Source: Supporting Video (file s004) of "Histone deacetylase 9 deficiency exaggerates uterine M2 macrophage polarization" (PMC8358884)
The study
The authors compare M1-like and M2-like macrophages from mouse uterus and spleen and from cultures, delete Hdac9/HDAC9 by CRISPR/Cas9 in mouse RAW 264.7 and human THP-1 cells, and test marker expression, proliferation, nitric oxide release and bead uptake.

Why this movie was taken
It accompanies the bead-uptake assay. It most likely shows RAW 264.7 cells polarized to M2 (IL4 + IL13, 24 h), with carboxylate-modified fluorescent latex beads, mean diameter 2 µm. Whether these cells are wild-type or Hdac9 knockout is not stated. Single panel: cells in grey transmitted light, bead fluorescence overlaid in green/yellow (the text calls the beads red; display colour may be arbitrary). Live-cell confocal system, 20× stated, 37°C, 5% CO2. Methods say one image every 2 s for 60 min, but the printed clock runs from 0 to about 29 min; many frames are repeats. Scale bar 10 µm.

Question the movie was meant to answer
How do the cells interact with the beads over time, and are any beads taken up?

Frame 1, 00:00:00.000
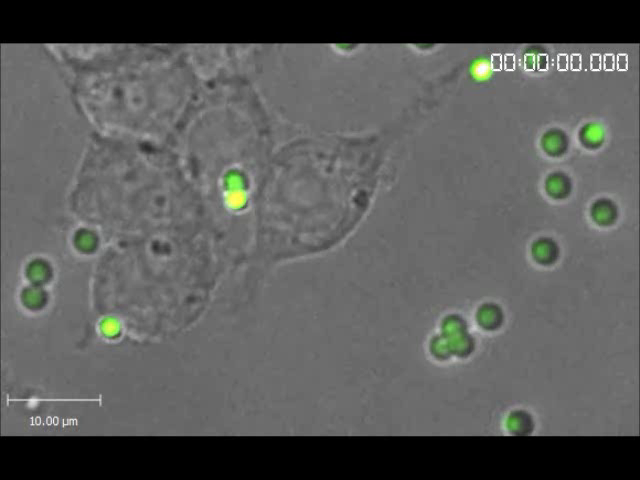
A cluster of about five macrophages, probably RAW 264.7 cells driven toward an M2-like state by IL4 and IL13, sits among 2 µm carboxylate-modified latex beads that act as artificial prey. In other work, macrophages bind such anionic particles largely through scavenger receptors. Actin then pushes the membrane around the particle as a phagocytic cup, which closes to form a phagosome that is carried inward. A 2 µm bead is small beside these cells, which are roughly 12 µm across, so engulfment can take only minutes once contact is firm. The assay asks whether contact leads to uptake or stops at binding.

The cells are spread and tightly apposed, with granules and vesicles in their cytoplasm. Several have already met beads. Two beads lie within the outline of the central cell, one is at the lower cell's free edge, and another is beside the junction between the two left-hand cells. The right-hand cell extends a long, thin process whose far end reaches a bead, possibly a tether. Most other beads lie free on the substrate. The central pair may be internalized or resting on top; bead brightness cannot settle this, because it also varies with focal height. Movement with the cell's contents would be better evidence.

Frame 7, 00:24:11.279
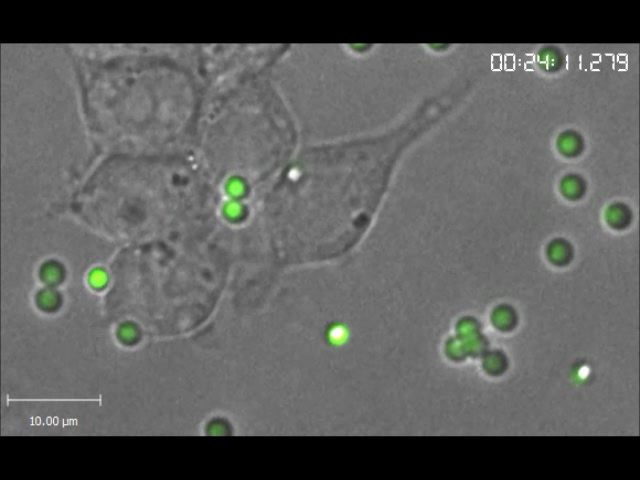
Over these 24 minutes the macrophages remodel their shape and the right-hand cell gains a bound particle, but no bead is clearly carried from outside to inside. A bright particle, probably a bead since it carries a trace of fluorescence, now sits where the right-hand cell meets its upper neighbour, a site that was empty at the start. The same cell keeps its long process, now thicker and smoother-edged, probably through actin-driven spreading. The bead at its far end is gone and none appears along the process, so the suspected tether was weak or only chance contact.

Measured against the free beads, which correct for stage drift, the bead beside the left-hand junction now lies about 4 µm further down the lower cell's edge, if it is the same bead. The lower cell's other bead remains at its margin. Both look bound rather than engulfed.

The central cell has shifted toward its right-hand neighbour, yet the bead pair moved about 2 µm the other way and now sits near the cell junctions. That weakens the case for internalization and fits surface attachment, though phagosomes can also move within cells. The route was not recorded, so brief uptake or release cannot be excluded.

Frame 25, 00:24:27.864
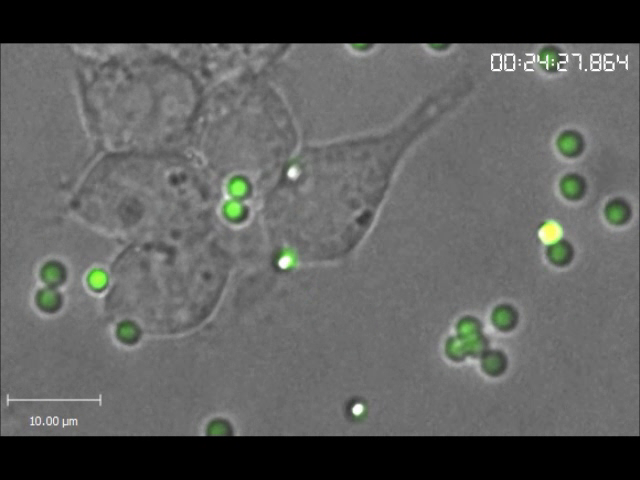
The right-hand macrophage meets a new bead, but through particle delivery rather than capture by the cell. A suspended bead travels about 10 µm in under 17 s and ends over the lower edge of this cell. Another suspended bead moves about 15 µm in broadly the same direction, far from any cell, so medium flow plus Brownian motion probably carries both; no process reaches out to pull either in. The arriving bead's changing brightness and sharpness suggest it is also changing height, so it may be passing above the margin rather than touching membrane.

By contrast, the bright particle at this cell's border with its upper neighbour, probably an out-of-focus bead, stays in place, as do the two beads on the lower cell's margin and, nearly, the central pair. Holding still amid moving beads supports attachment, or possibly internalization. No cup or inward transport is visible, and 17 s is short for uptake. The new encounter matters only if the bead stays.

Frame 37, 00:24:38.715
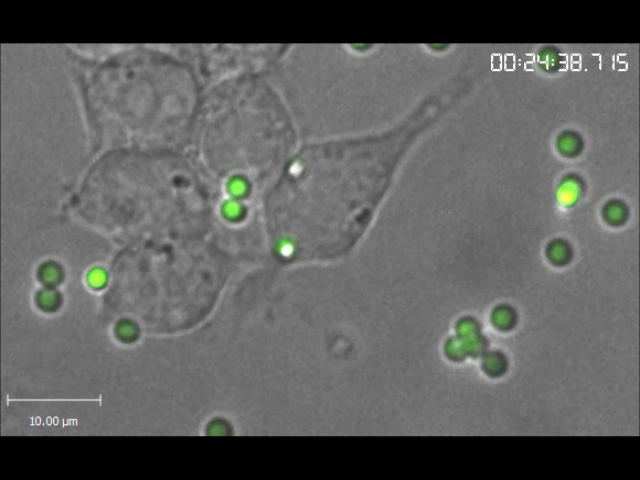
The right-hand macrophage now seems to be holding the bead that arrived at its lower edge, the first step toward uptake, though engulfment is not shown. Over 11 s the bead slows sharply and ends about 1.5 µm further inside the cell outline. A suspended bead away from the cells moves almost 5 µm in a similar direction, and another, probably the faint out-of-focus outline below the cells, about 7 µm. Receptor binding probably resists the flow.

The short inward step could be an early pull by actin beneath bound receptors, but it also follows the flow, so a loosely held bead rolling over the upper surface fits equally well. Its brightness rises and then falls, which suggests a change in height rather than enclosure. No cup is visible, and the cell margin barely changes.

The central pair and the lower cell's two beads stay put, consistent with firm attachment.

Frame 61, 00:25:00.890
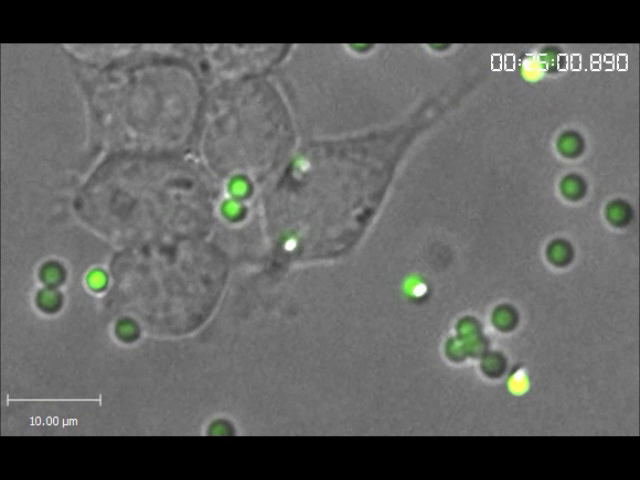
The right-hand macrophage still holds the bead at its lower margin, so firm or semi-firm binding now fits better than a passing bead. Over 22 s that bead shifts only about 0.6 µm inward, while a suspended bead in the open medium travels about 14 µm. Scavenger-type receptors probably anchor it, with actin beneath perhaps starting to pull. Yet the step is too small to separate pulling from bead jiggle or cell movement, and no cup or closing membrane is visible.

The particle at this cell's border with its upper neighbour, so far only weakly fluorescent, brightens in fluorescence, supporting its identity as a bead. Its transmitted image dims and blurs as a dark shadow appears beside it, which fits a height change or another bead passing overhead better than engulfment.

The central pair and the lower cell's two beads remain in place. Flow brings another suspended bead within several micrometres of the right-hand cell, which sends out no visible process toward it, so encounters still seem to depend on particle delivery.

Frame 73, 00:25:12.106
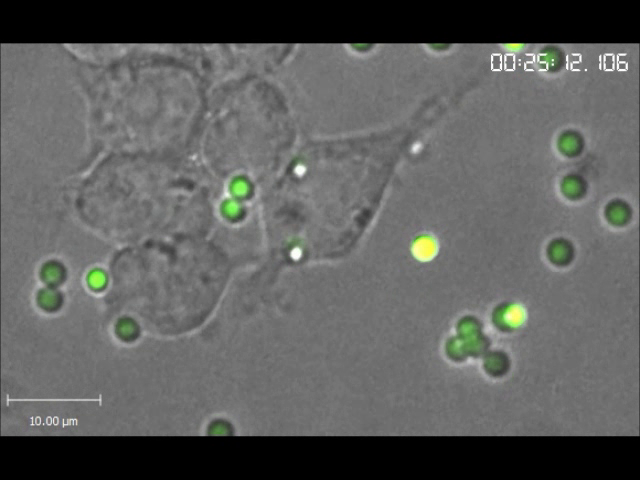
The right-hand macrophage keeps the bead near its lower edge, but without progress toward uptake. The bead moves about 1 µm back toward the margin, mostly in the first 6 s, so the earlier inward steps probably reflected rocking or rolling on the surface rather than an actin pull. Suspended beads drift about 4 and 7 µm the opposite way, so the flow did not push it there; a flexible receptor attachment and Brownian motion could explain this.

At this cell's border with its upper neighbour, the bead becomes sharp again, and a dark blur now lies over the cell between its two beads. A shadow that comes and goes over seconds fits a bead drifting overhead, and the quick recovery argues against engulfment.

A bright particle newly appears beside the base of the long process, probably the out-of-focus bead last seen below it, delivered by flow. No membrane visibly reaches for it, and contact is unproven. The central pair and the lower cell's beads stay put, still consistent with binding.

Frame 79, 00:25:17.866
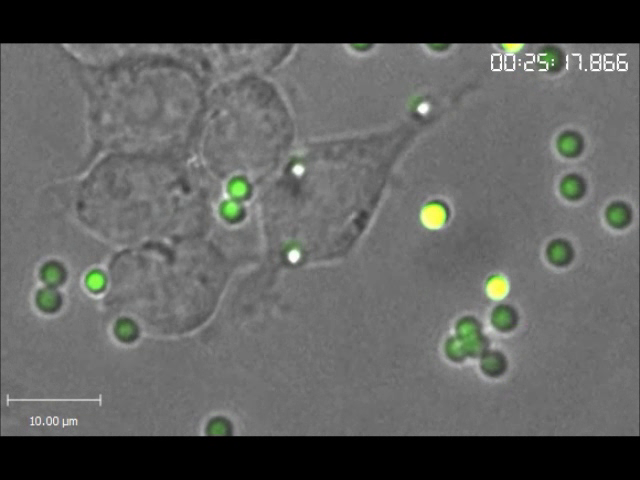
The right-hand macrophage has a bead carried across its long process, with no sign that the cell is capturing it. The particle at the base of the process travels about 4 µm in under 6 s and now lies over the process further from the cell body. Weak fluorescence beside it supports its identity as a bead. Two suspended beads in the open medium move about 3.5 to 4 µm in broadly similar directions, so flow and Brownian motion explain its path. In other macrophages, particles caught on thin processes are usually drawn toward the cell body by actin; this bead goes outward at nearly the pace of the medium, arguing against such a pull and against firm binding so far.

By contrast, the bead at this cell's lower edge moves less than half a micrometre, so its attachment continues to resist flow. The upper-border bead, the central pair and the lower cell's beads also hold position. The dark blur over the cell shifts about 2.5 µm to lie beside the upper-border bead, whose own image is unchanged, so it is probably a bead drifting overhead. No engulfment is visible.

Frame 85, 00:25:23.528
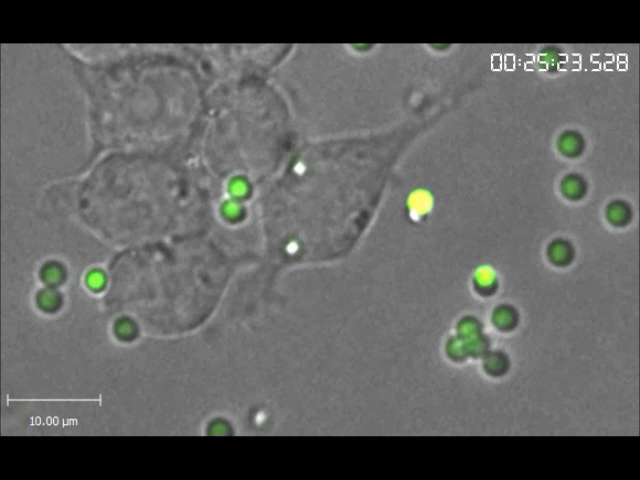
The right-hand macrophage fails to hold the bead carried over its long process. That bead moves about 1 µm sideways, to just outside the process edge, and fades as it probably leaves focus. It goes the way two suspended beads in the open medium drift, each about 2 to 3 µm, so flow or Brownian motion explains its path better than actin pulling it toward the cell body.

The bead at this cell's lower margin again moves about 1 µm inward, undoing its earlier outward step. Repeated travel within so small a range suggests a flexible surface tether, perhaps a few receptor bonds, rather than progress toward engulfment.

The bead at the upper border stays sharp while the dark blur beside it moves on. A similar dark patch now lies about 4 µm further along, at the upper neighbour's margin, so it is probably the same bead passing overhead, though a membrane ruffle there remains possible.

The central pair and the lower cell's beads stay put; no uptake is visible.

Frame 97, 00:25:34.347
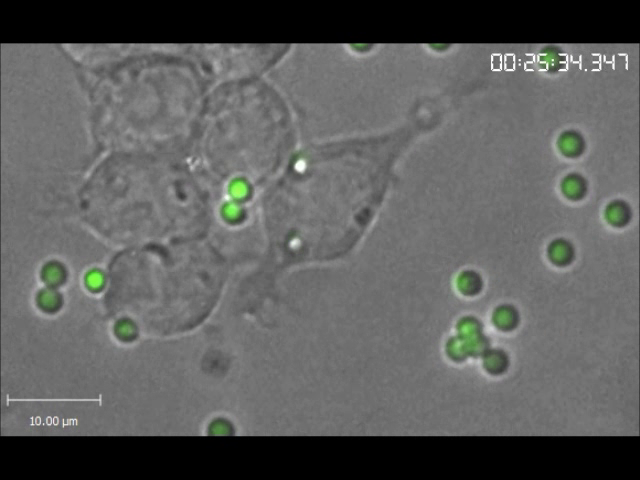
The macrophages keep their bound beads but complete no visible uptake, while passing beads leave without capture. A dark patch crosses the upper neighbour by about 3.4 µm in 5 s and is gone by the end. Below the cells, a drifting bead turns from a bright spot into a similar dark blur. Together these favour a bead passing overhead over the membrane ruffle I offered earlier.

The right-hand macrophage meets another suspended bead, which drifts about 7 µm to beside its long process and is then no longer distinct. A rounded bulge on the process could be that bead out of focus, but a swelling was already there before it arrived, so a vesicle or local widening fits as well.

At this cell's lower edge, the bead shifts only about half a micrometre and dims, more likely tilting or changing height on its tether than being enclosed, since no cup appears. Ruffle-like folds sharpen in the thin sheet between this cell and the lower one, suggesting active actin, but not directed at a bead.

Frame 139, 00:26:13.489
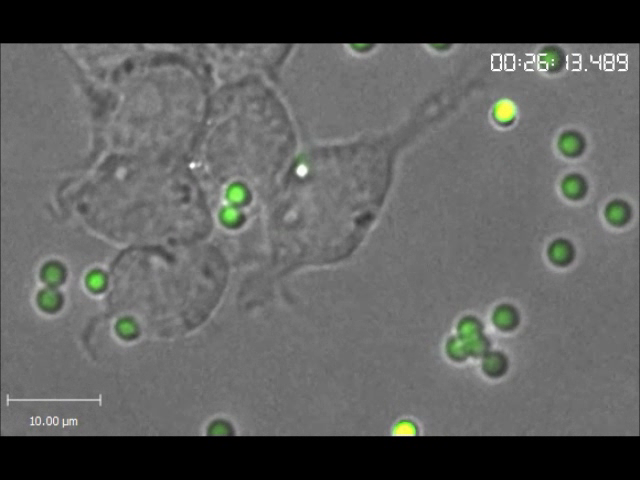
The right-hand macrophage's lower bead leaves the margin and travels over the cell body, the best candidate for uptake so far, though not a proven one. It moves about 3 µm in several steps, beyond its earlier rocking range. Its fluorescence fades out by about 25:57, yet a bead-sized pale outline continues the same track in every later image. The bead is therefore probably still with the cell and only out of focus. Actin-driven engulfment and inward transport could explain this, but so could a bead carried or rolling up the sloping upper surface, which would raise it in the same way. No cup is visible.

The left-hand cell develops a similar pale round spot that never fluoresces and where no bead was seen to arrive, so appearance alone cannot identify a bead.

A bead beside the free cluster lifts off and drifts about 19 µm toward the long process, stopping a few micrometres short of it. The lower macrophage extends a thin, curved fold beyond its lower bead, while its left-hand neighbour shows a similar fold at its edge. These look like actin-driven ruffles. The lower cell's fold could come to enclose its bead, but the bead barely moves. The central pair and upper-border bead also hold position.

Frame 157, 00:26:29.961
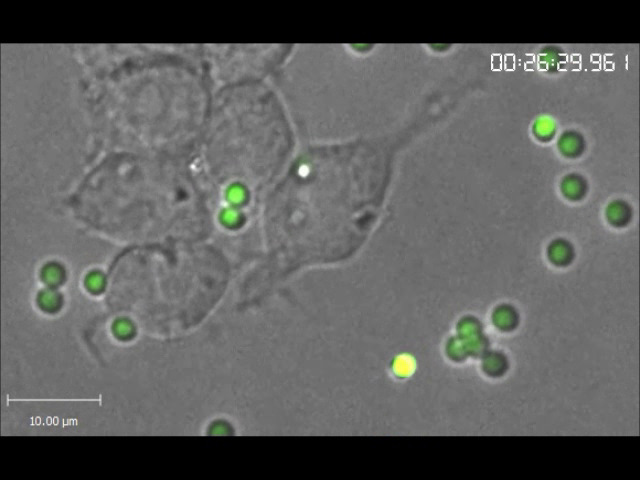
The macrophages gain no new bead in these 16 s, and the one nearest the right-hand cell's long process escapes. It moves about 5 µm away and ends beside a bead on the substrate, while another suspended bead drifts about 6.5 µm upward from below the cells. Their different directions argue against one uniform flow, and Brownian motion alone could carry a 2 µm bead roughly this far.

The right-hand cell keeps its candidate for uptake in view as a pale, bead-sized outline that stays within about a micrometre of the same place. It does not regain fluorescence. That does not rule out a bead, since one above the fluorescence focus would look dark; it leaves open whether the bead is inside or on the upper surface. A bead that had drifted away should not leave such an outline in place.

The left-hand cell's edge fold draws back into a pointed corner, a ruffle that probably collapsed without catching anything. The lower cell keeps its curved fold near its bead, and its upper attached bead loses about a quarter of its fluorescence while substrate beads stay constant. That bead has probably shifted in height on the membrane, so attachment is not rigid. No engulfment is visible.

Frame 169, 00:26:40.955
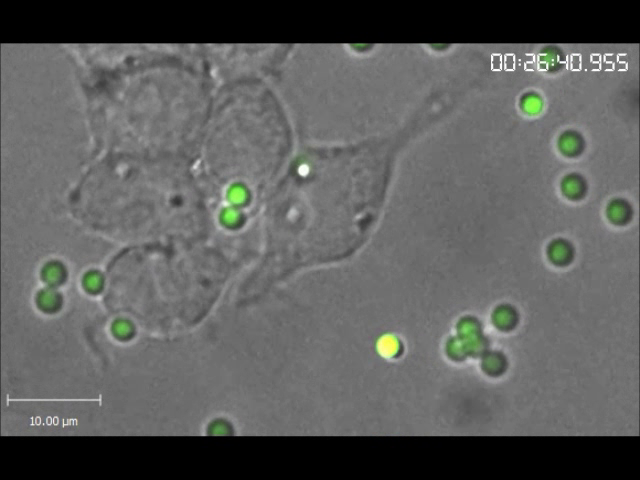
The macrophages neither catch nor engulf a new bead in these 11 s, and the two loose beads wander without reaching a cell. Each ends about 3 µm from where it began. The one near the substrate beads turns partway, while the one below the cells does nearly all its travel in the first half, then almost stops. Such uneven steps fit Brownian motion, which could carry a 2 µm bead this far without steady flow or cellular pull.

The right-hand cell's round structure stays in place and roughly doubles its contrast in transmitted light, still without fluorescence. That fits the missing bead coming back toward focus, and shows it is held by the cell; it does not show whether membrane encloses it.

The left-hand macrophage moves a dark, non-fluorescent granule about 1 µm through its cytoplasm, probably by organelle transport or local cytoplasmic movement rather than carriage of a bead. The sheet beneath the right-hand cell loses its fine outer projections, perhaps actin-rich spikes that retracted, though a focus change could hide them. A dark patch strengthens at the upper-left cell's margin, either a ruffle or a bead overhead; similar blurs appear in the cell-free medium. The attached beads hold position.

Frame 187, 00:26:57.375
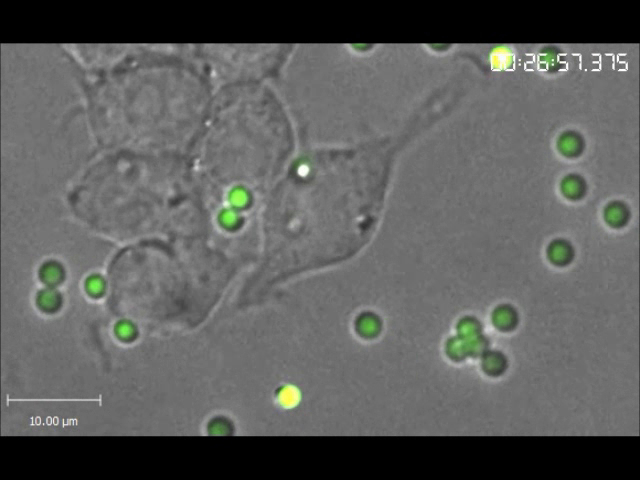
The right-hand macrophage's hidden bead shows itself again: the round structure moves about 1.2 µm toward the lower margin and a trace of fluorescence returns, where the surrounding cytoplasm has none. An ordinary vesicle would not fluoresce, so this is probably the bead that faded from the lower edge. Its contrast rises and then falls, so its height is still changing; it could be inside the cell or on its upper surface.

The macrophages gain another possible encounter, but capture none visibly. A loose bead drifts about 5 µm to the far end of the right-hand cell's long process, mostly in the first 11 s. The tip looks darker and slightly curved there, which could be a small ruffle, but contact is unproven. Below the cells, one bead moves about 3 µm closer to them, nearly all in the last 5 s, and a new bead comes into view and stays out of reach.

The dark patch at the upper-left cell's margin is gone and another now darkens the lower cell, fitting beads overhead. The upper-left cell shows a thin curved fold at its free edge, probably an actin ruffle, touching no bead. The lower cell's lower bead brightens while substrate beads do not, so it is probably rising on the membrane.

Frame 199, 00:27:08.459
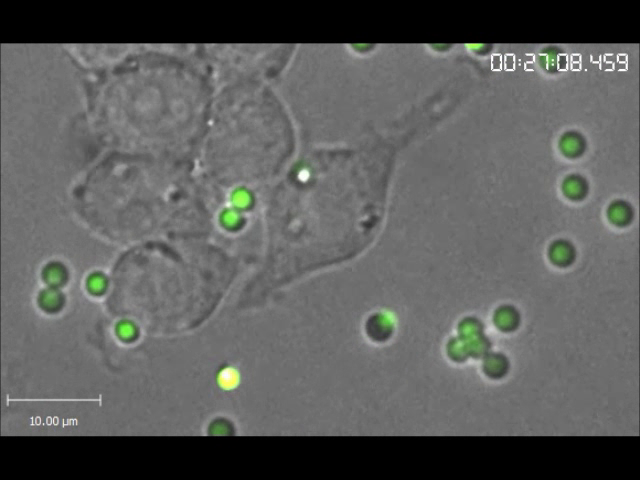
The right-hand macrophage fails to draw in the bead at the end of its long process. That bead moves about 3 µm past the tip, nearly all in the first 6 s, without travelling toward the cell body. The dark, curved feature at the tip becomes fainter, giving no support for a ruffle closing on prey, though brief touch cannot be excluded.

On the cell body, the upper-border bead creeps about half a micrometre away from the cell junction, a small step that could be transport or movement of the surface. The deeper round structure stays faint but keeps its trace of fluorescence.

The lower macrophage may soon have an encounter: a suspended bead drifts about 6 µm and now lies roughly 6 µm from its margin. No process reaches toward it. Another bead nearby moves about 1 µm, and its fluorescence is offset from its outline, probably because it moved between the two exposures, so it too is loose.

The dark patch over the lower cell disappears within 6 s, and another blurs the upper-left cell's edge, again fitting beads overhead. The lower cell's curved fold broadens, probably through actin remodelling. Its lower bead stays in place but brightens by about a quarter, so it is probably lifting above the substrate beads. Binding persists without visible engulfment.

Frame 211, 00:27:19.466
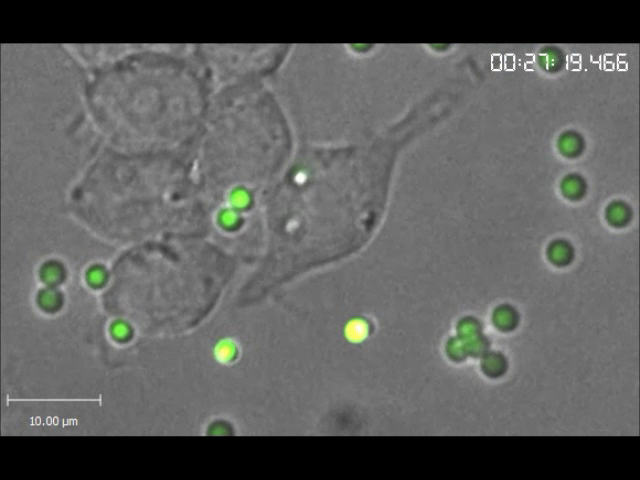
The macrophages capture no new bead in these 11 s, although one comes nearer the lower cell. It wanders away from the cell and then back, about 3 µm each time, ending roughly 4 µm from the margin. A second loose bead also changes direction, so Brownian motion explains the approach better than cellular pull.

The lower macrophage's two attached beads move about half a micrometre or slightly more relative to the substrate beads, one outward and one along the edge. As the margin also seems to spread slightly, the membrane may be carrying them; neither moves inward.

The right-hand cell's two held beads come to look alike. The deeper round structure doubles its contrast in transmitted light and keeps a trace of fluorescence, while the upper-border bead creeps a further 0.4 µm from the junction and loses about a quarter of its fluorescence. Both probably lie above the fluorescence focus, within the cell or on its upper surface; uptake remains unproven.

The bead beyond the long process leaves view, yet the dark curve at the tip is clear again, fitting a ruffle or membrane edge rather than a cup around prey.

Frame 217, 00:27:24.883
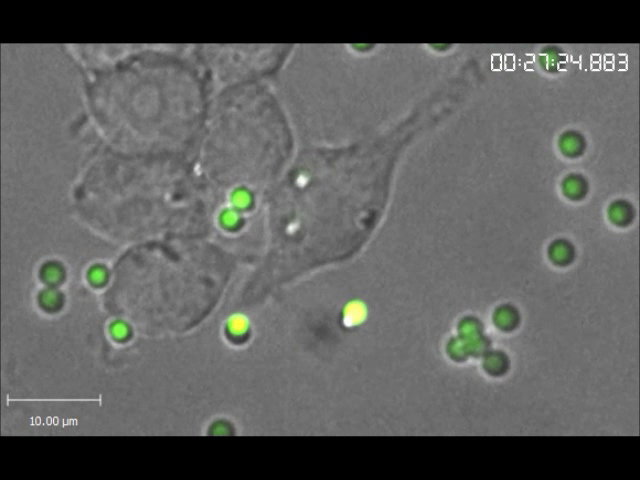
The right-hand macrophage's missing bead is recovered: the deeper round structure sharpens into a bright core with a dark edge and its fluorescence roughly triples, though it stays weak, much like the upper-border bead. The latter loses about a third of its fluorescence and edges slightly further from the cell junction. The bead that left the lower margin has therefore stayed with the cell for over a minute. Whether it lies inside or on the upper surface remains unresolved, because the return of contrast shows only that its height has changed.

The macrophages engulf no other bead visibly, but the lower and right-hand cells now have a loose one almost within reach. It moves about 2 to 3 µm toward them and ends only about 1 µm from the thin sheet at the right-hand cell's lower tip, with no process reaching out to it. A second bead moves about 2 µm in broadly the same direction. Brownian motion could explain both, though if the dark blur now below the cells is the one that was further away, its roughly 10 µm shift would require flow, probably faster higher in the medium.

The sheet's dark edge softens, from actin remodelling or a focus change. The other attached beads stay put, consistent with binding.

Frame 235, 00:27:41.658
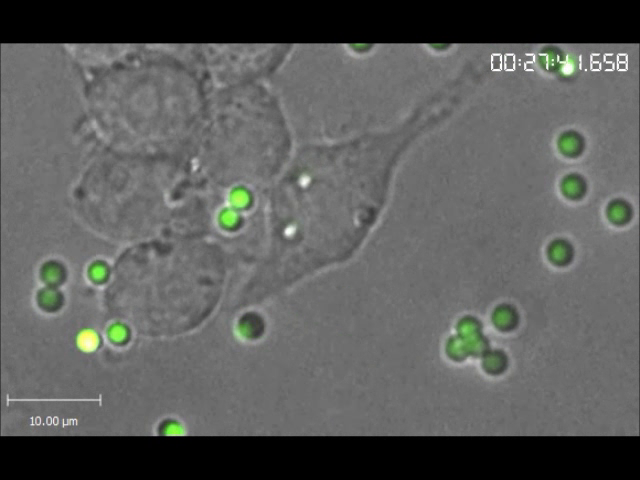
The macrophages again capture nothing new visibly, and the loose bead nearest them sinks beside the right-hand cell instead of being drawn in. Within 6 s that bead dims to nearly match the beads on the substrate, so it is probably close to their level. It then wanders 1 to 2 µm around the tip of the thin sheet, its fluorescence still offset from its outline, which fits Brownian motion rather than a receptor anchor.

The lower macrophage gains a bright neighbour in the last 6 s, about 3 µm from its lower attached bead but with no clear membrane contact. The bright bead below the right-hand cell disappears in that same interval. One bead making both ends of this 28 µm trip would need fast flow, so a different bead arriving is likelier.

The right-hand cell keeps its deeper bead, which fades and sharpens again while remaining weakly fluorescent throughout. The fading therefore reflects small changes in height, not loss of the bead. A left-hand cell shows stronger curved folds near its inner border, probably ruffling or a focus change. The attached beads shift only about half a micrometre or less, and the lower cell's lower bead is now much brighter than the substrate beads it once matched, fitting a bead held higher on the membrane.

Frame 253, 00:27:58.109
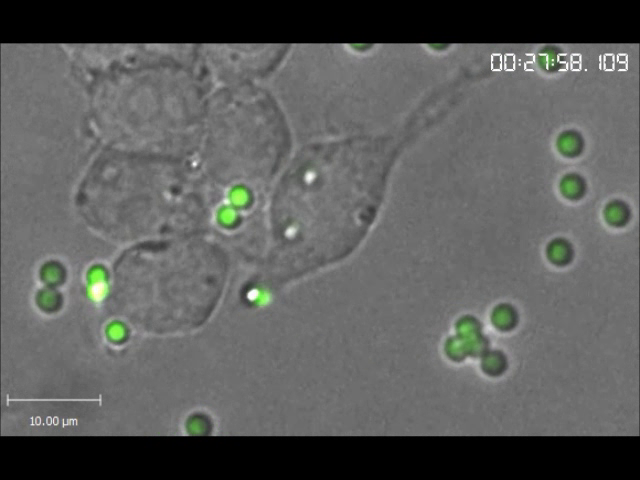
The macrophages have two loose beads at their surfaces, but still engulf nothing visibly. Beside the lower cell, the bright bead first reaches the lower attached bead. A bead, probably the same one, then lies about 4 µm along the margin and ends overlapping the upper attached bead. It may be touching membrane or its neighbour bead, but a bead not yet held could make such steps by Brownian motion.

At the right-hand cell's lower tip, the other bead brightens in place, then moves about 2 to 3 µm to the edge, so it is still changing height and not anchored. It partly covers the tip of the thin sheet, and nothing indicates that the sheet reached for it.

The right-hand cell now grips its deeper bead more tightly. Between images about 5 s apart it moves only about 0.2 µm, against about 0.6 µm while it rocked at the margin, as expected if more receptor bonds formed or membrane enclosed it. The upper-border bead creeps roughly 0.8 µm inward, which could be early transport or movement with the cell surface.

The left-hand cell's inner folds shrink to a compact dark spot, fitting a collapsing ruffle. The other attached beads hardly move.

